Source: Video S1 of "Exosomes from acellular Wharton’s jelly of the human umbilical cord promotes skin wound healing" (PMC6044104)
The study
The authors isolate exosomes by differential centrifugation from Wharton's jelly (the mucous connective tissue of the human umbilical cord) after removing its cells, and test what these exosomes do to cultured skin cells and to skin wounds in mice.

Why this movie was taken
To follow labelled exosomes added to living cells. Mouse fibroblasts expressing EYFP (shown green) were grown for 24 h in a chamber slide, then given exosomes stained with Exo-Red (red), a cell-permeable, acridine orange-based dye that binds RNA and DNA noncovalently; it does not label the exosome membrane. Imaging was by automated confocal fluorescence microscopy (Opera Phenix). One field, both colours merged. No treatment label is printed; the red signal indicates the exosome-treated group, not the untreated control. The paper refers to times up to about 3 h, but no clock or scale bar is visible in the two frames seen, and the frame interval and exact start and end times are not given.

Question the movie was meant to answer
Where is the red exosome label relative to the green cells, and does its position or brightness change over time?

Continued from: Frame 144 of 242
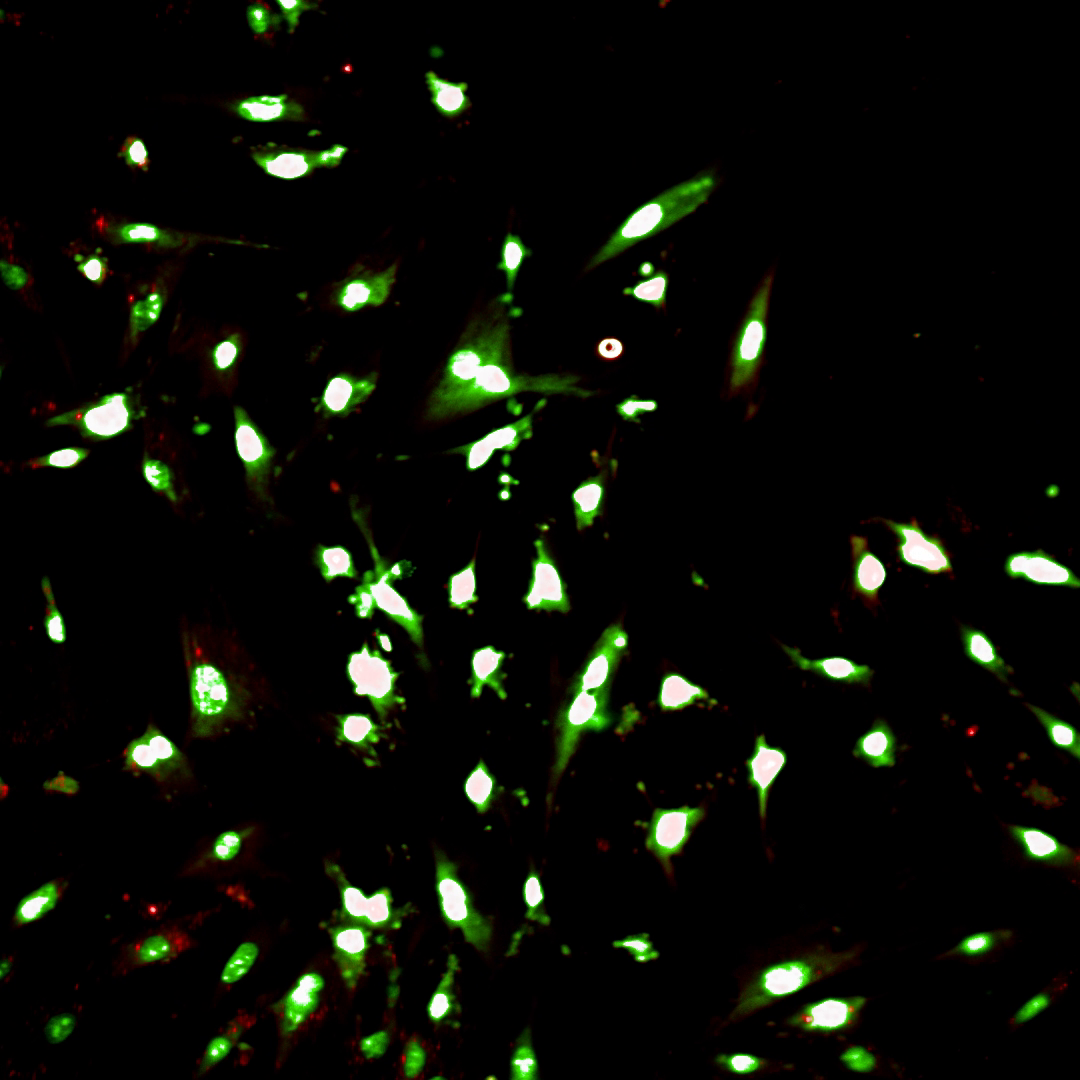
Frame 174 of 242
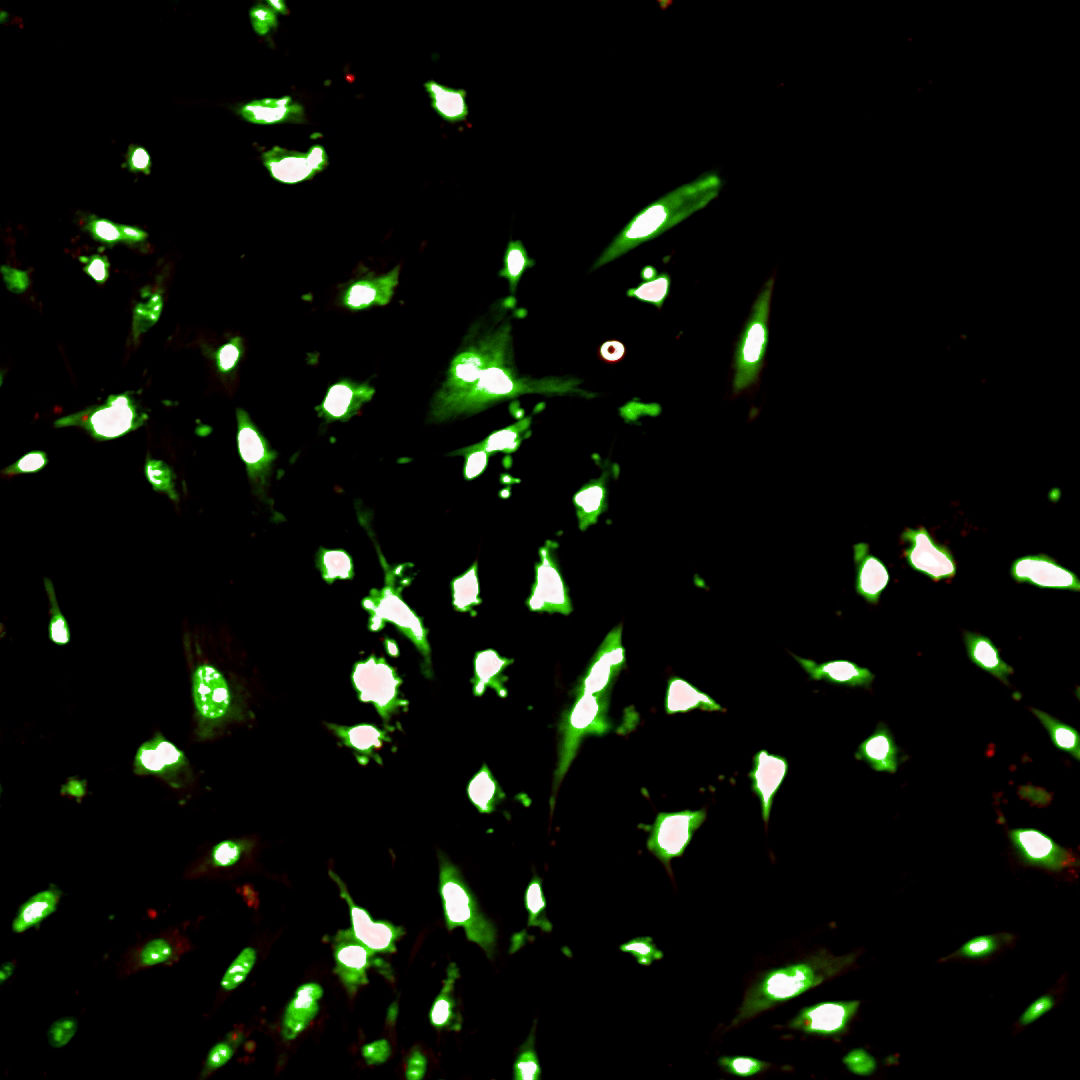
The fibroblasts are mostly holding their collapsed shapes, and contraction continues only in scattered cells. At the upper left, a spindle cell loses its long process abruptly early on and becomes a short, two-lobed body; a nearby cell pulls in its tail more gradually. The collapsed fibroblast at the right loses its thin tether to its neighbour and compacts, supporting recoil rather than migration. Below the paired nuclei, one saturated body resolves into two. These are the two neighbouring cells that had been drawn over each other, now sliding apart, so this is neither division nor fragmentation.

Exo-Red puncta fade further, including in the lower-left cells that kept them longest, and no cell visibly gains any. EYFP-channel signal no longer rises everywhere: one of the paired nuclei and a small fragment nearby dim, which suggests bleaching or dye loss now outweighs transfer there. The large left fibroblast keeps its many nuclear spots. In mouse nuclei these could be DNA-dense chromocentres, so the nucleolus reading needs caution.

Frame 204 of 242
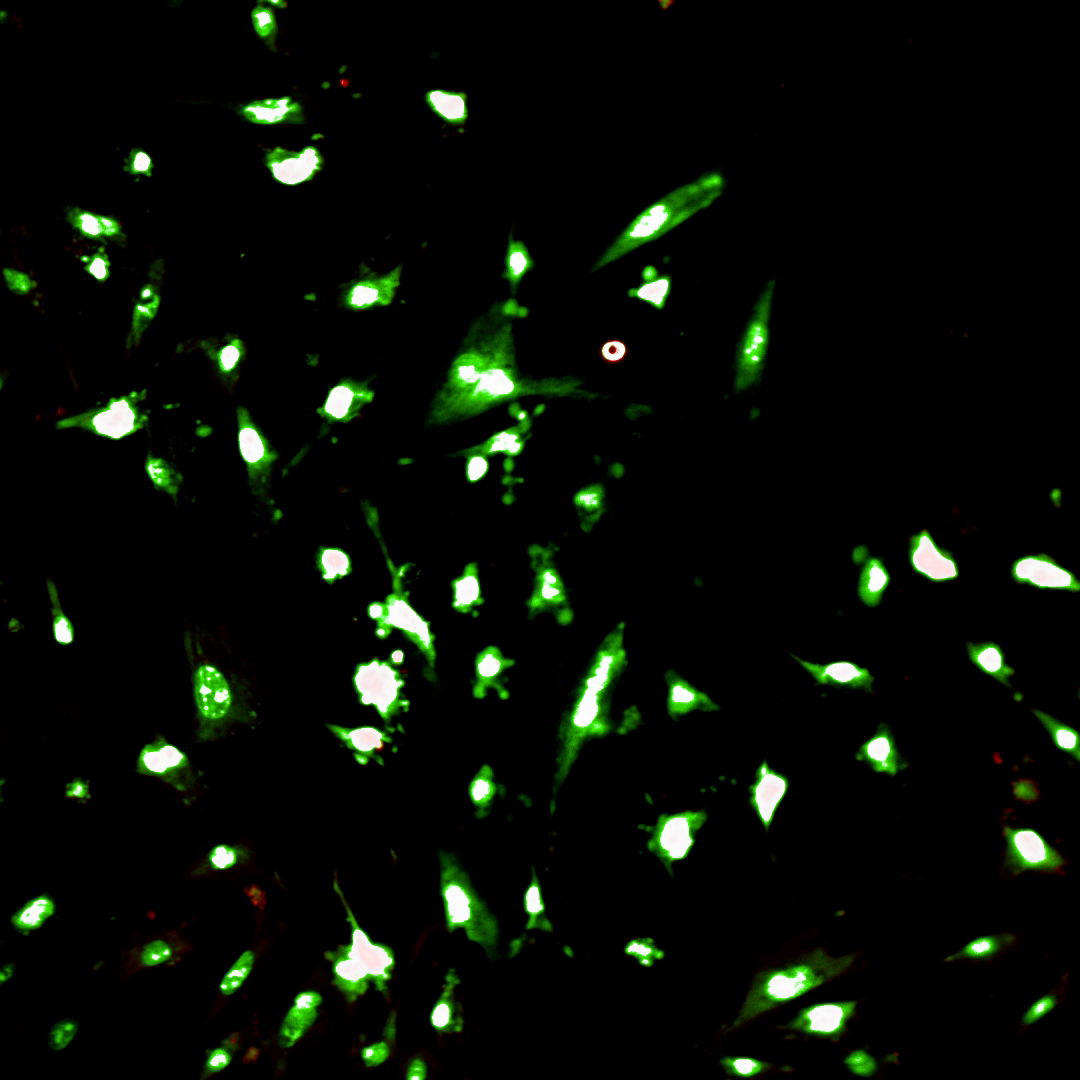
Several collapsed fibroblasts now lose EYFP-channel signal abruptly, one by one, probably because their plasma membranes become leaky and soluble EYFP and unbound dye escape. In the central group, a triangular cell stays saturated for most of the interval, then dims sharply, leaving a small bright core among pale rounded blebs. Two neighbours, one pointed and one compact, follow at the end, while others nearby remain saturated. Uniform bleaching would not pick out single cells so suddenly, so the earlier bleaching explanation for dimming is too general. Lytic death is likely but not proven without a membrane-integrity dye.

The spindle cell at the upper right keeps its outline while its saturated nucleus gives way late to several bright spots, consistent with retained nucleic-acid-bound dye in chromocentres or nucleoli.

Contraction persists locally: two lower-left cells draw into one mass about midway, without evidence of fusion. The triangular two-nucleus area still holds. Residual Exo-Red fades further, and no cell visibly gains puncta.

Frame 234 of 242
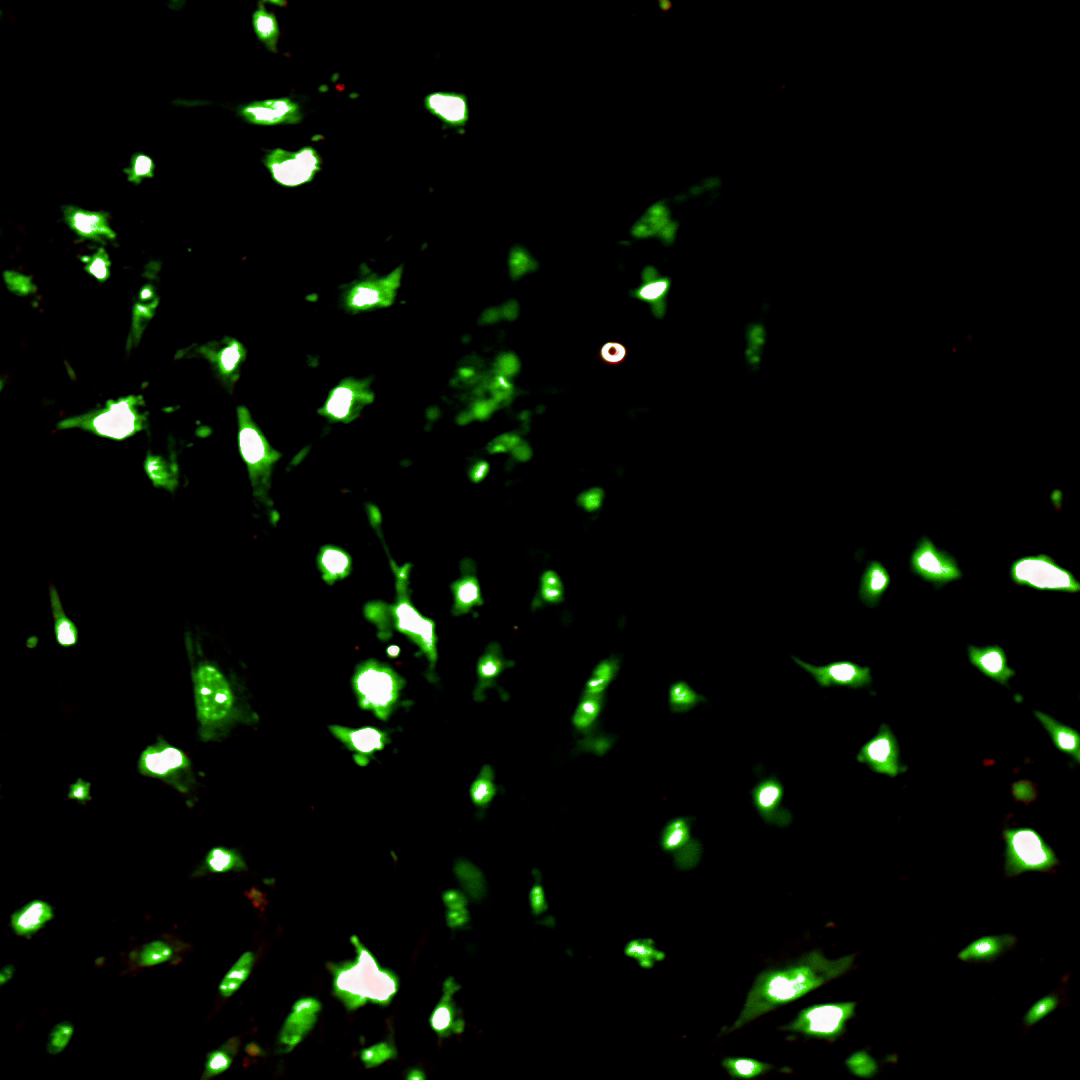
More fibroblasts now go through the sudden signal loss, which supports leaky plasma membranes and probable lytic death. It is concentrated in the central groups, where vesicular dye was lost earliest, while most cells on the left and at the outer right edge stay saturated. The right is not spared: the collapsed fibroblast there fades past midway to a small bright core in pale cytoplasm, so having retracted early did not protect it. The triangular two-nucleus area, the long holdout, fails abruptly past midway: its spread cytoplasm vanishes, leaving dim, rounded lobes, so dye leakage there preceded collapse by a long delay. The upper-right spindle cell fades earlier, then shrinks to a remnant. A second spindle cell above it loses its cytoplasm at almost the same time as the two-nucleus area, baring a spotted nucleus with a rounded bleb beside it.

In the lower centre, a broad fibroblast collapses early into a patchy, probably nuclear, core beside a smooth, pale bleb that enlarges. Two cells to its right dim in turn and form similar blebs. Such blisters suggest membrane detached from a failing cortex and swelling with fluid; their lasting signal means some membrane still retains dye or EYFP.

The large left fibroblast shows fewer nuclear spots, consistent with bleaching or dye loss. Only traces of Exo-Red remain, with no visible new uptake.

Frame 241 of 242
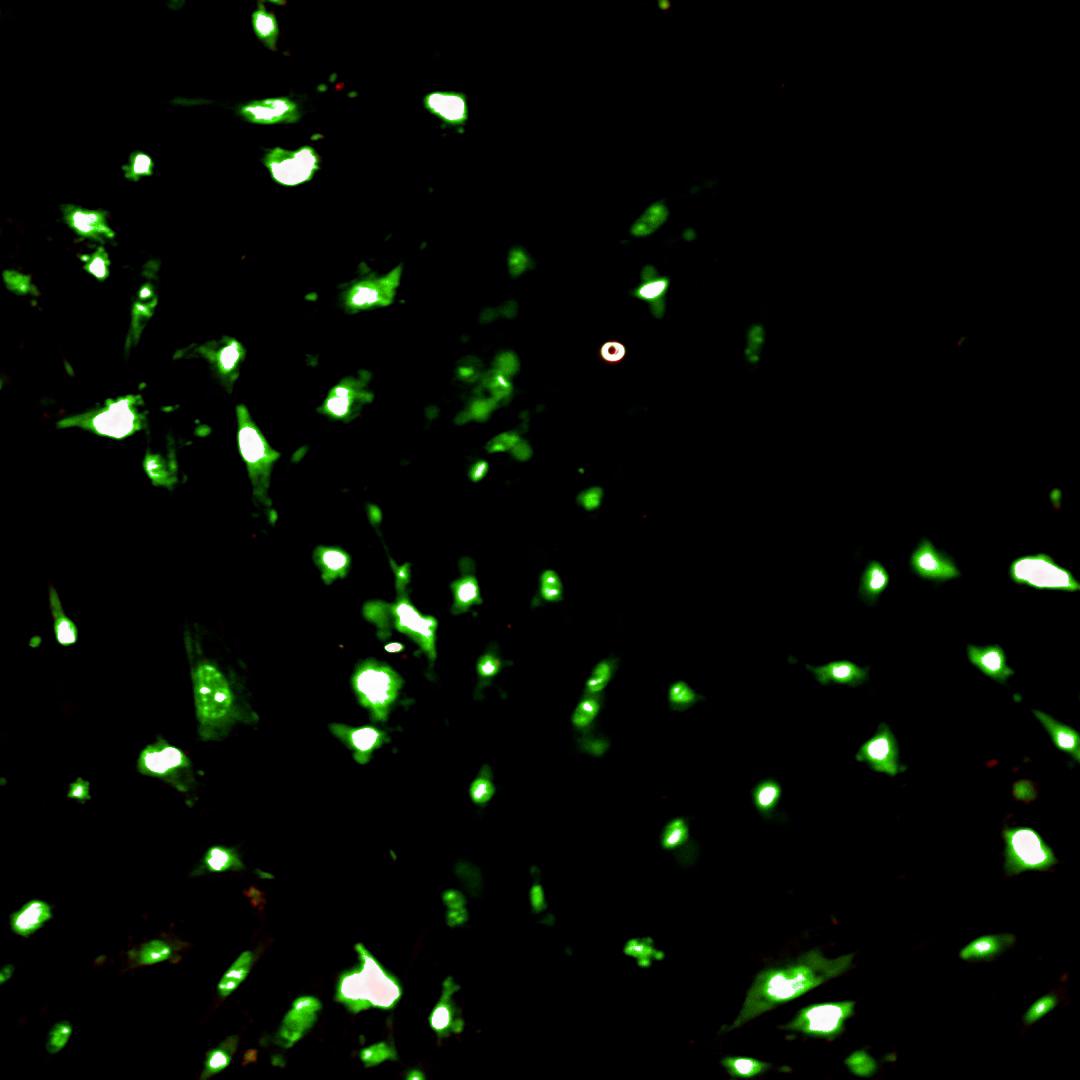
The leaky fibroblasts are being reduced to their nuclei. In the lower centre, the pale blebs fade steadily while the adjoining cores keep most of their signal. The membrane retention I inferred earlier was therefore temporary: bleb contents, probably soluble EYFP and unbound dye, leak out, while dye bound to nuclear DNA and RNA largely stays, though bleaching may add to the fading. At the upper right, the second spindle cell is already a bare, spotted nucleus. The pale lobe lying against it moves off late as a separate round bleb, so this is a detached piece shifting rather than cytoplasm clearing. The first spindle cell's small remnant hardly changes.

Intact-looking cells are still entering the sequence: a spindle cell in the right-hand group drops its long tip, leaving a bead, and a left-central cell becomes knobbly. Many others barely change.

On the movie's question, Exo-Red begins cytoplasmic and perinuclear, then fades almost completely, with no visible late uptake. Dye redistribution, bleaching and cell damage explain this better than exosome trafficking, but without dye-only or unexposed controls the cause stays open.

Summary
The fibroblasts begin heavily loaded with Exo-Red in cytoplasmic and perinuclear puncta, a pattern that fits endosomes and lysosomes in other cells (frame 1). No clock is visible, so times are frame numbers. The EYFP channel first dims slightly, up to about frame 15, then saturates many nuclei by frames 31–87 while puncta fade. This probably reflects acridine orange-based dye leaving acidic vesicles and binding nuclear RNA and perhaps DNA, with light damage a likely trigger. In other work, blue light on acridine orange-stained fibroblasts turns red lysosomal puncta into green fluorescence within two minutes, though that source holds that living nuclei bind the dye mainly in nucleoli (PMC10459729). One right-edge cell retracts from the start; from about frame 87 to 174, many cells withdraw processes, bleb and compact, consistent with failing adhesion under actomyosin tension. From about frame 174 to 241, individual cells, mainly in the central groups, abruptly lose cytoplasmic signal while nucleus-like cores remain. Their plasma membranes probably leak, releasing soluble EYFP and unbound dye but leaving nucleic-acid-bound dye. Lytic death is likely but untested. Timing varies: the spread two-nucleus area holds through frame 204 and fails near 220, whereas many left-hand cells remain bright at 241.

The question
The movie answers this partly. Frame 1 shows Exo-Red mainly in the cytoplasm and along processes of the fibroblasts, often clustered beside nuclei, with few puncta in cell-free gaps. The brightest puncta hold until about frame 31. The area showing Exo-Red outside strong EYFP-channel signal then falls to about a third of its start by frame 89, a tenth by 121 and under one per cent by 201. Some label moves inward with retracting cells, and some becomes diffuse haze, but no directed transport of individual puncta can be followed. Uptake is not captured, because cells are loaded at the start and none visibly gains puncta. A merged view cannot separate internalised from surface label, and dye position cannot stand for exosome position.

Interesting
1. Dye release and collapse are separable. The two-nucleus area has mostly diffuse signal by frame 105 but collapses only near 220, suggesting slow injury between vesicle leakage and membrane failure. Moderately sure. Test with galectin-3 puncta, a membrane-integrity dye, and caspase, necroptosis or ferroptosis inhibitors.

2. Damage timing follows distance from the field centre. Exo-Red fades earlier near the centre (rank correlation 0.61), and late EYFP-channel loss is greater there (0.55). Uneven light is a good candidate, but cell crowding, dye dose or damage spreading between neighbours could give the same map. Light-activated toxicity is plausible because acridine orange delivered by exosomes killed melanoma cells after blue light in other work (PMC6010124). The gradient is fairly clear; its cause is not. Test by mapping illumination, shifting the field, varying light dose, adding antioxidants, and comparing unexposed and dye-only cells.

3. The large left fibroblast brightens its nucleus between about frames 31 and 81, before most of its Exo-Red is gone, then loses the rest with no further nuclear rise and remains spread at 241. Nuclear dye therefore does not by itself commit a cell to collapse within the movie, perhaps because this cell, away from the centre, received less light. Low confidence, from one cell. Test with separate unsaturated channels, a pH-insensitive exosome membrane label, lysosomal markers, and nucleolar and chromocentre stains.

